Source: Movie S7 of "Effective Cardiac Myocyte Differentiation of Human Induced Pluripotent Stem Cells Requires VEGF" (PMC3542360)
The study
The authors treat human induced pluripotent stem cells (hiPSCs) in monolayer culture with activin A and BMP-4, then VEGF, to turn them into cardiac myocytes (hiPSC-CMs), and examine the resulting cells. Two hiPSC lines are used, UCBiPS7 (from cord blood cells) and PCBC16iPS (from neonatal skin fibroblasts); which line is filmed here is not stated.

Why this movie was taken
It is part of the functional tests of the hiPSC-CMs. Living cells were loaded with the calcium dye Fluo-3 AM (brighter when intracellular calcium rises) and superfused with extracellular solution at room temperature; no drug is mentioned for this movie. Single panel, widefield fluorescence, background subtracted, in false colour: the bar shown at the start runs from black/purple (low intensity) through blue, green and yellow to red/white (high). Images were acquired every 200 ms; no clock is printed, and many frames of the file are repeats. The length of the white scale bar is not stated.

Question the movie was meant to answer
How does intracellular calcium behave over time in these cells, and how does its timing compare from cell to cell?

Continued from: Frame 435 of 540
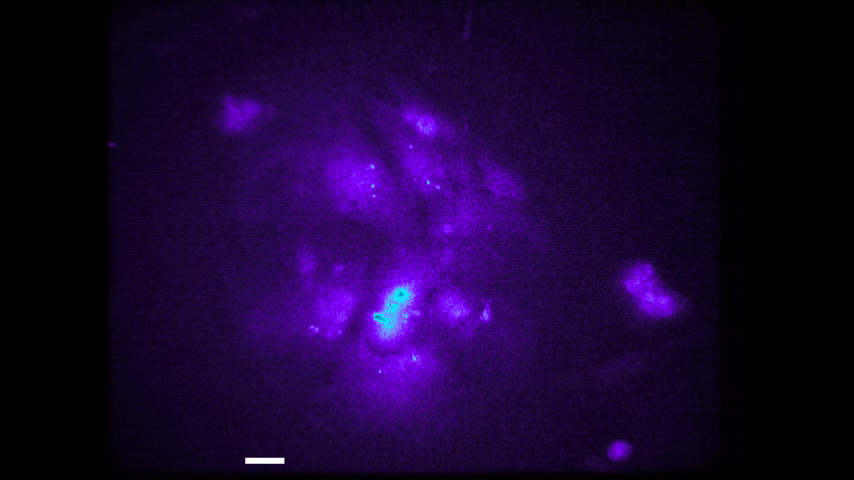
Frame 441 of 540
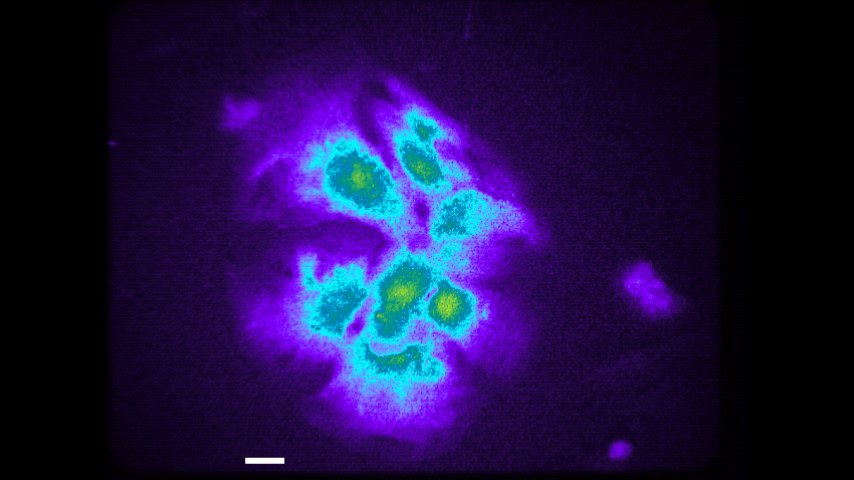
The coupled myocytes fire a fifth shared beat. Fluo-3 goes from low to high within one sampling step in every cell of the cluster and fills the thin margins, so an action potential through gap junctions remains the best explanation. The uppermost cell joins in despite its recent local flare, so that release probably drew on only part of its store, or the store had already refilled.

The last interval is about 3.6 s, against 3.1 to 3.3 s before it, a difference larger than the sampling uncertainty. The pacemaker is therefore rhythmic but may be slowing. Calcium buffering by the dye, light exposure or natural beat variability could explain this.

The roles of the two alternating cells swap again: the rounder cell is now the brightest of the cluster, and the lower mass of the persistently bright cell rises less than in the fourth beat. The latter's upper flare was still growing slightly in the last acquisition beforehand, which keeps it a candidate trigger without proof.

The upper-left cell rises around one broad centre rather than paired nuclei, as if cytosol leads again. The isolated elongated cell dims and the other detached cells do not rise.

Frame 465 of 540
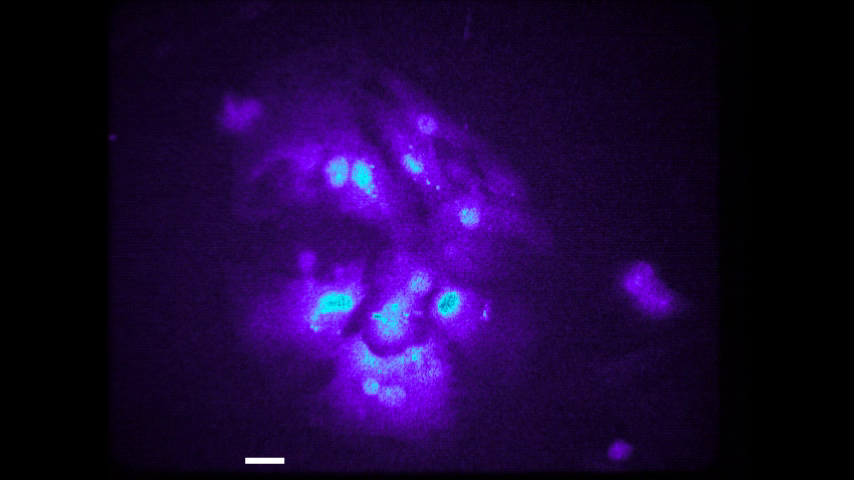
The coupled myocytes crest and then clear the fifth beat, still removing calcium in an orderly way despite the longer interval before it. Many cells gain more Fluo-3 before their cytosol drops steeply together, presumably through SERCA and the exchanger, and then falls more slowly. Compact nuclei emerge from the dimming cytosol and fade later, including the pairs in the upper-left and lowest cells.

The two alternating cells again turn over at opposite extremes. The lower mass of the persistently bright cell dims while its neighbours are still rising, as in the first and third beats but not the second and fourth, so this is a weak, short release rather than evidence of earlier firing. The rounder cell does the opposite, climbing and staying bright across its body before shrinking to one oval nucleus. Its late, large response also belongs to the first, third and fifth beats only, so it is not a fixed trait such as shape. Incomplete recovery of stores or ryanodine receptors after each large release is a likely cause; the long interval and room temperature make such slow recovery notable.

The isolated elongated cell flares briefly at its middle near the cluster's peak, after the shared upstroke.

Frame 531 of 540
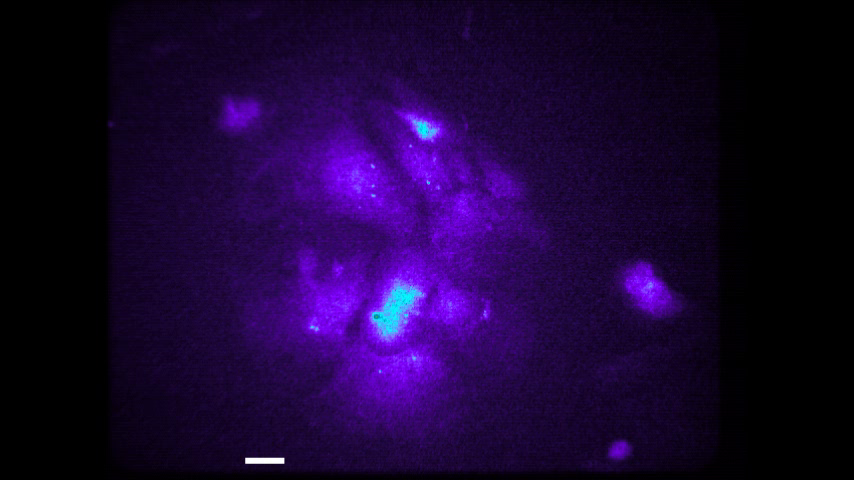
The coupled myocytes finish recovering from the fifth beat and return to local, unsynchronised release. Fluo-3 fades from the nuclei last, until the upper-left and lowest pairs merge into dim cytosol.

The persistently bright cell brightens from its lasting mass toward its upper end, partly subsides, then extends further, probably as slow waves between ryanodine receptor clusters in a refilled store. Its neighbours stay low even as the signal fills much of its length, so this release has not recruited the group. That weakens it as an immediate trigger, though exchanger current could still bring a beat closer. Its fuller flares also came before the second and fourth beats, when its own release was large, so they may simply mark a well-filled store.

The uppermost cell shows a small focus near its tapered end, which subsides before a stronger flare around its nuclear region. Its sites probably recover separately.

About 3 s have passed since the fifth upstroke without a sixth, which is compatible with a slowing pacemaker.

The isolated elongated cell flares early and again midway in shifting regions of its lower lobe, still about once a second, while the cluster stays quiet.

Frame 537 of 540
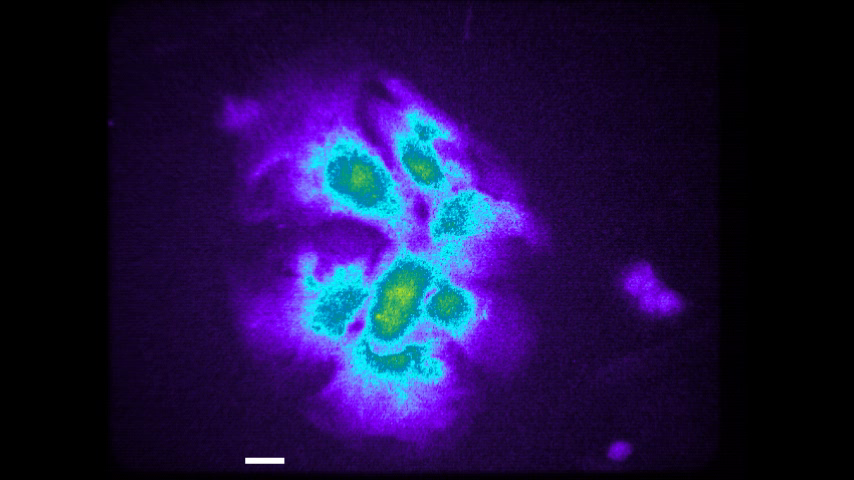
The coupled myocytes fire a sixth shared beat. Fluo-3 jumps from low to cell-wide in every touching cell and refills the thin margins, again as if an action potential crosses gap junctions and triggers store release in each cell. This interval, about 3.2 s, is shorter than the previous one, so I should withdraw the idea of a slowing pacemaker: beat-to-beat variability fits better.

Just beforehand, two cells were releasing locally, the uppermost cell and the persistently bright one. Either could have added depolarising exchanger current, but neither can be named the source. The uppermost cell's flare site gains only modestly, while the cell body below it rises much further. Its release sites there may have been partly spent, although that end may also be thinner.

The alternation seems to continue: the persistently bright cell rises more strongly than at the fifth onset and the rounder cell less, as in the second and fourth beats, although the movie ends before their peaks can be compared.

The upper-left cell again rises around one broad centre, with no nuclear pair distinct yet. The isolated elongated cell and the other detached cells hardly change, so the shared beat stays confined to touching cells; the small round cell's early overlap with the first beat had begun before it.

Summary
These hiPSC-derived myocytes cycle calcium in two ways. The touching cells share a cell-wide transient, caught rising near frames 45, 135, 231–237, 333, 441 and 537. Each 200 ms acquisition fills six frames, so the beats are 3.1 to 3.6 s apart. This fits an action potential spreading through gap junctions, opening L-type channels and triggering ryanodine receptor release, the route shown for hiPSC-CM transients elsewhere (PMC3069979). Cytosolic calcium then falls quickly, presumably through SERCA and the exchanger, while compact nuclei rise late and fade last (frames 75, 183, 267, 363, 465).

Most cells repeat the same transient, but two touching cells alternate in opposite phase. The rounder cell is large and prolonged in beats one, three and five, and small in two and four; the persistently bright cell does the reverse (frames 62, 154, 246, 353, 460).

Between beats, individual cells release calcium locally without recruiting neighbours (frames 39, 129, 327, 405–435, 531), probably as waves. The lower lobe of the isolated elongated cell flares about once a second throughout. Voltage, contraction and the channels themselves were not recorded, so mechanisms are inferred from other cardiac work.

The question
Intracellular calcium rises and falls repeatedly and, with no drug mentioned, apparently spontaneously. Touching cells rise together, within one or two 200 ms steps, in all six beats (frames 45, 135, 237, 333, 441, 537). When the upstroke is caught part-way (frames 135, 333), the lowest cell and one outer edge lag the upper-left and persistently bright cells slightly; this may be conduction delay or slower local release. Synchronous timing does not mean equal release, as the alternating pair shows. Local releases between beats are not synchronised (frames 39, 327, 435, 531). Detached cells do not follow the beat: the elongated one keeps its faster rhythm (frames 154, 183, 267), and the small round one flares occasionally (frames 39–45, 75, 357).

The movie answers clearly for repeated cycling and cluster synchrony. It answers only partly for exact timing: at 200 ms it cannot establish conduction order or the pacemaker. With so few detached cells, it suggests but does not prove that contact is required.

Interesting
1. Two adjoining cells show calcium alternans in opposite phase. The roughly 1.5-fold or greater change in transient size, absent from other cells, argues against a sampling or dye effect. Incomplete recovery of stores or ryanodine receptors could cause it, as proposed in other work (PMC8539281), with slow recovery at room temperature a guess. Confidence in the alternation is high over five complete beats, in its cause low. Test with fast voltage and calcium imaging, a range of pacing rates and warming.

2. Local releases recur between beats, and the persistently bright cell often flares shortly before one (frames 327, 435, 531). Its calcium could drive exchanger current that helps pace the cluster, or its store may simply refill on that schedule. Confidence in the releases is high, in pacing low. Test with ryanodine or local ablation of that cell.

3. Nuclear calcium lags the cytosol, as in adult myocytes where it enters mainly through pores (PMC6373492), and two cells show paired nuclei (frames 75, 267). Confidence in the lag is fairly high, in binucleation moderate, since cells may overlap. Test with nucleus-targeted sensors and DNA and membrane stains.

4. The isolated elongated cell repeats a local wave about every second, usually from its middle toward its lower end, while its upper lobe stays flat. It could be an immature myocyte lacking electrical entrainment, or a non-myocyte, lying against a quiet cell. Confidence in its independence is high, in its identity low. Test with troponin and membrane staining and patch clamp.

